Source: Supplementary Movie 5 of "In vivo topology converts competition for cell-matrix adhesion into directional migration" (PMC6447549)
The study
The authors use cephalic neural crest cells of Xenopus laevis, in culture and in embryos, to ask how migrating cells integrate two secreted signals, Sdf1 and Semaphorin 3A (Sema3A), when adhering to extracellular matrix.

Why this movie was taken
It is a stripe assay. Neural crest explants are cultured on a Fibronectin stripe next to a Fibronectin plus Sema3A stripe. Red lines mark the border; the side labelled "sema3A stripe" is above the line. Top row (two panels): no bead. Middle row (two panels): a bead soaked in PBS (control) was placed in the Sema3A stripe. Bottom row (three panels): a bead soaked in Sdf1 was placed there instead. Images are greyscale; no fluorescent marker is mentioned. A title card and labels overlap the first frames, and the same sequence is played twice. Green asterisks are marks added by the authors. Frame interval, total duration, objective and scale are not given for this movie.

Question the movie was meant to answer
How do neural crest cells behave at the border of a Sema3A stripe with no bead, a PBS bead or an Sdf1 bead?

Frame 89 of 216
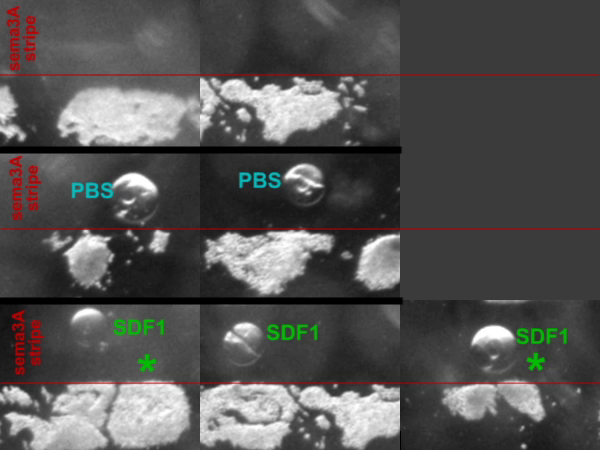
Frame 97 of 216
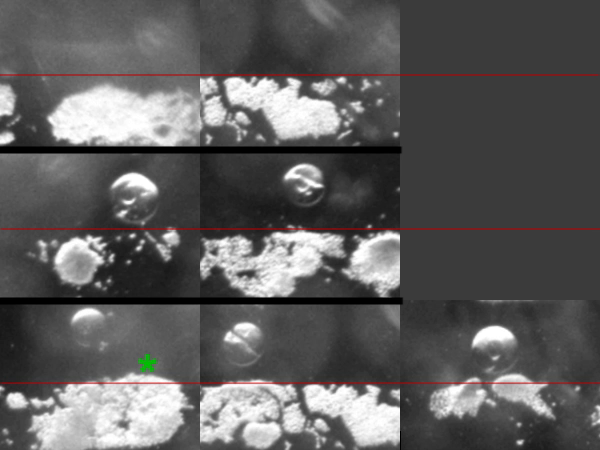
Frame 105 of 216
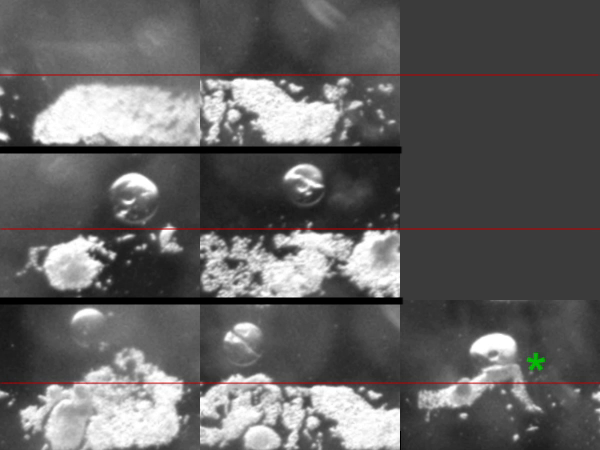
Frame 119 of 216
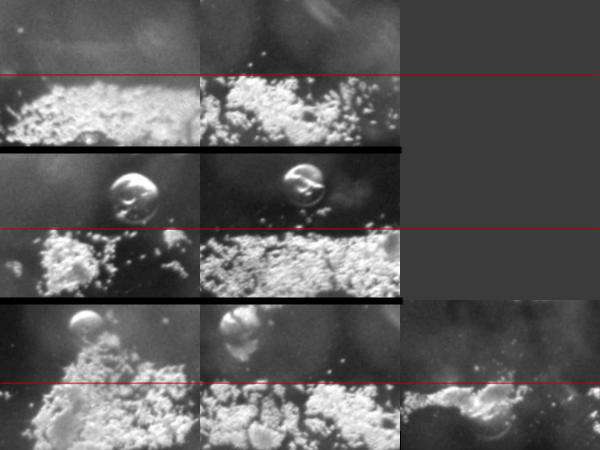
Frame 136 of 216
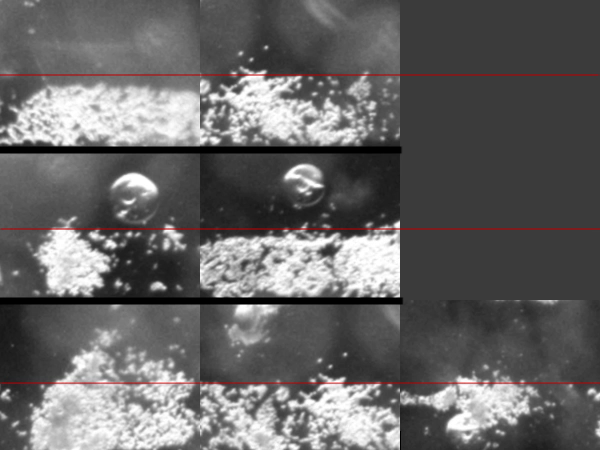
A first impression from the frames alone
The crest leaves Sema3A territory only after its Sdf1 bead has jumped back to Fibronectin. Frames: the two lobes join over the border and reach the underside of the bead (105). By 109 the bead is gone from its place while the crest still stands in Sema3A. By 113-120 the crest lies back on plain Fibronectin over the displaced bead. This is an accidental source-removal experiment within one explant. Inference: permission to stay in Sema3A may need a continuously present Sdf1 source, so it would be reversible within a few recorded steps. Elastic recoil, or cells dragged back by the bead, would look similar.

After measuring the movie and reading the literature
Neural crest retreats with its loose attractant bead
In one of three cultures, migrating frog cells crossed into a repellent zone to reach a bead carrying an attractant, the loose bead then slid back under them and the cells drew back with it, so the attractant was never taken away and its necessity was not tested.

The cause cannot be tested here: nothing in these movies removes Sdf1 from a crest that has crossed, or pulls back an inert bead with cells attached. What can be tested is whether this was accidental source removal, and that reading does not hold.

The event is real, in one of three Sdf1 panels. The crest crosses the border, meets its bead, and later lies on Fibronectin with the bead beneath or within it. Background and neighbouring cells are still, and the second showing is the same recording.

The sequence is gradual. The crest overlaps the bead's lower rim by frames 96-98; the bead has moved by 101 and has sunk 17 px by 108. Its rim reappears below the border at 110. Only frame 109 shows crest without bead; the bead's path then runs through the cell sheet, so I infer that it is hidden. The crest front starts back at 110, but clears the border only at about 121, some 80 minutes after the whole bead. So the first reader's order is right for the end of the retreat. From 111 to 120, bead rim and front descend 14 and 13 px, with the same narrow cap of cells ahead of the bead. Against simple carriage, the bead outran the front in the preceding step, 15 px to 5.

The source was therefore moved, not removed. Following the bead, being dragged by it, recoil of an arched sheet that had just lost one leg, and weak grip on Sema3A all remain possible.

Comparisons help only in part. In three of three Sdf1 panels, large bead movement came after cell contact, though bead 2 wobbled by 1-2 px earlier. The two PBS beads did not move, but were not engulfed. In panel 2 the bead moved away from the border with cells attached. In panel 1 cells stayed over the border for 16 pictures after their bead fell among them. In two measured panels of Movie 6 the crossed cells reach a plateau and do not withdraw, although one of its beads also shifted about 5 px.

The paper reports entry only, and its Movie 6 beads were greased in place. The closest precedent, which I opened, is the 2010 report that crest pushes loose Sdf1 beads and changes direction to follow them. What remains new is one explant retreating with such a bead over a Sema3A border. Whether Sdf1 must stay present is a fair question that I found no direct test of. Fixed beads and washing in a Cxcr4 inhibitor would answer it.

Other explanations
1. Fall in local Sdf1 and loss of permission to stay (first reader). About 0.07 as the main cause. For: retreat follows bead displacement, and the last cells leave about 80 min after the bead clears the border. Against: the source stays in contact with the explant. Panel 1 is only weak counter-evidence: its bead falls 20 px and is no longer distinguishable by about 132-136, yet 1730-1999 px above the line persist from 120 to 136; that bead also stays among cells on the Sema3A side.

2. Elastic recoil of a stretched sheet. About 0.3 as a contributor. For: arch with two legs at 101-108; right leg lets go at about 109-110, when motion is fastest. Against: the front then takes 11 pictures to reach the line. Not tested.

3. Weak grip on Sema3A, sheet slides back. About 0.3 as a contributor. The paper reports impaired adhesion and detachment. Not tested here.

4. Flow, drift or a knock to the dish. About 0.05. Against: still background and left cells; PBS beads still.

5. Editing artefact. Below 0.02; only frame 109 is ambiguous.

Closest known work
Nearest, opened: PMC2913244 (2010). Same: Xenopus crest with free Sdf1 beads that move when pushed; cells change direction to follow them, PBS beads ignored. Its Movie S3 was not viewed. Differs: no Sema3A border. What is left as new: one explant that retreated with its bead back over a Sema3A border.

PMC6447549 (source; opened): same assay, entry only.
PMC3083402 (opened): SDF1 lowers growth-cone sensitivity to Sema3A in chick neurons; no source removal in the passages read.
PMC8714065 (opened): Xenopus crest on Sema3A with Piezo1 loss; no Sdf1 bead removal in the passages read.
PMC12822358 (abstract only): crest clusters move towards SDF-1 by rear contractility.
Searches on removal or washout gave no matching title or abstract.

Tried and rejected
- My first draft said that any lag is 0-1 picture and that crest and bead left together. The measured rim narrows this: the START coincides, but the front clears the line about 8 pictures after the bead.
- My first draft said all three grease-held beads in Movie 6 stay put. Measured: beads 1 and 2 match at 0 px (r falls to 0.54 and 0.78; bead 1 reads +3 px once, at r 0.62), but bead 3 shifts 5 px by frame 130 (r 0.83) and is then lost. So Movie 6 is not a clean fixed-bead control in all panels.
- Circle fits after 104 failed. Template matches in panel 3 after 110 and in panels 1-2 below r 0.75 are not used.
- Front-window flow was pinned by the drawn line; front remeasured by row median. The upward search in a check merges front and bead from 103 and is used only up to 102.
- Panel 2 as a replicate of withdrawal: near-border area falls from 594 to 6 px (112-124), but the tongue tears and part rides off on the bead.
- Late single cells over the line as an Sdf1 effect: the second no-bead panel also has 66-91 px there at 128-136.
- Movie 7 shows no bead.

